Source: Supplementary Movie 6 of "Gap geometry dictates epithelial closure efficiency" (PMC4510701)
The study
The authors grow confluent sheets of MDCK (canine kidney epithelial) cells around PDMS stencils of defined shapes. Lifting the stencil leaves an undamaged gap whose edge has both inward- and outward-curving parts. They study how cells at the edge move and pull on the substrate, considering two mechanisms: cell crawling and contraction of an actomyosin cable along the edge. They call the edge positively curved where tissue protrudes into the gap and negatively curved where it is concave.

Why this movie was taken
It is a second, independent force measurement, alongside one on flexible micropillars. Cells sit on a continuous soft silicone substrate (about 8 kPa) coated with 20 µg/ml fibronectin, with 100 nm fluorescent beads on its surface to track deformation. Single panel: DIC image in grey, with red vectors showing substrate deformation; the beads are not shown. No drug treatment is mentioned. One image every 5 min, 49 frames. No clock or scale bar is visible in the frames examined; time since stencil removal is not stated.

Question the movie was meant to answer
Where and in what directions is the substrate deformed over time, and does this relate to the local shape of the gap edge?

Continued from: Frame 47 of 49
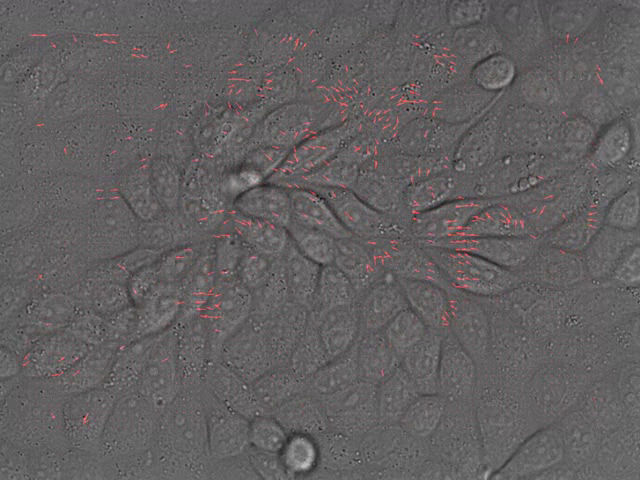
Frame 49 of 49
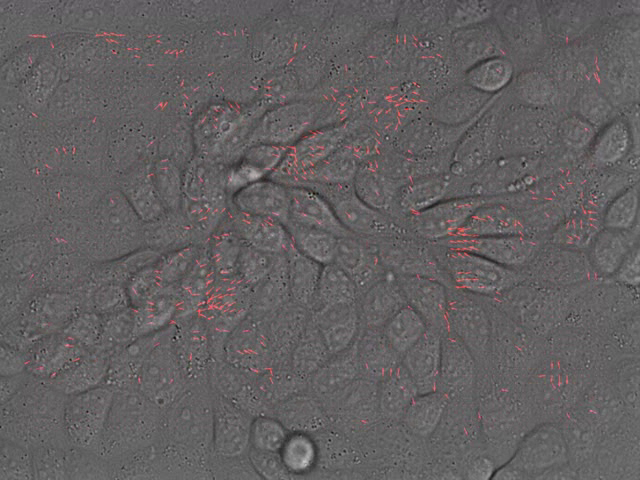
The healed sheet still trades load between anchorages instead of settling to a uniform tension. On the tongue's left side, the small cluster expands within five minutes, then tightens into a fan slanting toward one spot, as a few cells contracting onto a shared adhesion site might produce. In the sealed horn, the spindle cells' band peaks at the same time, then thins to a narrower core still aligned with their long axes; some stress fibres or adhesions have probably relaxed.

The trailing cells behind the remnant regain aligned vectors within five minutes and largely keep them, so their grip is intermittent, and I was too quick to call it transient. The bright remnant persists between their borders, leaving extrusion or death incomplete or unproven. The newer rounded cell above becomes more oval but has not divided: early elongation in mitosis or respreading are both possible.

With no free edge left, these loads no longer map onto gap curvature.

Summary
An MDCK sheet closes a gap by crawling, in which lamellipodia grip fibronectin and pull it backward, and by actomyosin tension along the edge, which helps only where the edge is concave. This sheet probably used both. DIC shows no cable directly, but GFP-actin imaging in the same study shows a bright cable along the edge and a lamellipodium at the tip of the protrusion. At 0–15 min the convex tongue's front strained the silicone, many vectors pointing back into the tissue, and a lamellipodium spread over its right flank. It met a lamella from the right margin at about 20 min, and the lower part of that narrow horn was covered by about 30 min, while the left arc crept in smoothly. From 65 to 135 min strain moved between the tongue's front, the left side and the margin beside a rounded cell, often running along the edge. The gap became an oval, largely concave by 125 min, halved or more between 145 and 155 min, and had no visible free edge by 170 min. Strain at the closure site dropped just before sealing, but cells kept reloading the substrate until the end (240 min), especially in the sealed horn.

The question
Partly answered. Early deformation clustered at the convex tongue, with many vectors pointing back into the tissue (frames 1, 2 and 14), consistent with crawling. On concave and flattened edges, strain was patchy, concentrated at corners and beside the rounded cell, and often ran along the margin (frames 4, 14 and 26), as cable tension on adhesions could produce. The smooth left arc moved with little strain beneath it over long stretches. The mapping is imperfect: the concave right margin also carried vectors pointing back into the tissue (frames 2 and 3), the tongue carried tangential vectors (frames 17 and 20), the rounded cell may confound its margin, and strain persisted without an edge (frames 37–49). A field-wide drop in vectors between frames 3 and 4, noise, an unknown vector scale and unlabelled actomyosin prevent a clear answer.

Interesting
First, the rounded cell stayed round for at least 210 min without visible division, while surrounding strain came and went; it then shrank to a remnant between its neighbours (230–240 min). A second cell, away from the gap, stayed domed and undivided for at least 100 min (frames 28–49), so prolonged rounding need not depend on the edge. By contrast, cells in the tongue and behind the left corner rounded and probably divided within roughly half an hour to an hour. Failed mitosis followed by extrusion, or death, are possible. I am confident of the prolonged rounding, not of its fate. Histone and caspase-3 reporters with confocal sections would test this.

Second, load on the left side passed between sites. A first bundle beneath the tongue's corner cell was strong at about 10–50 min and then faded; a second, more than two cell widths away behind the lower left arc, loaded from about 70 min, peaked at 100–105 min, faded by 125 min and reloaded at 145–150 min beside a cell that had just lost its dome. Adhesions may be handed on as the corner moves, a moderately supported idea. Imaging paxillin and myosin light chain with traction, with and without low-dose blebbistatin, would test it.

Third, spindle cells in the sealed horn still strained the substrate along their long axes more than two hours after filling (frames 37, 47 and 49). Closure may leave lasting alignment and tension. The alignment is fairly clear; its cause is a guess. Actin imaging, laser cuts and comparison with never-gapped sheets would test it.

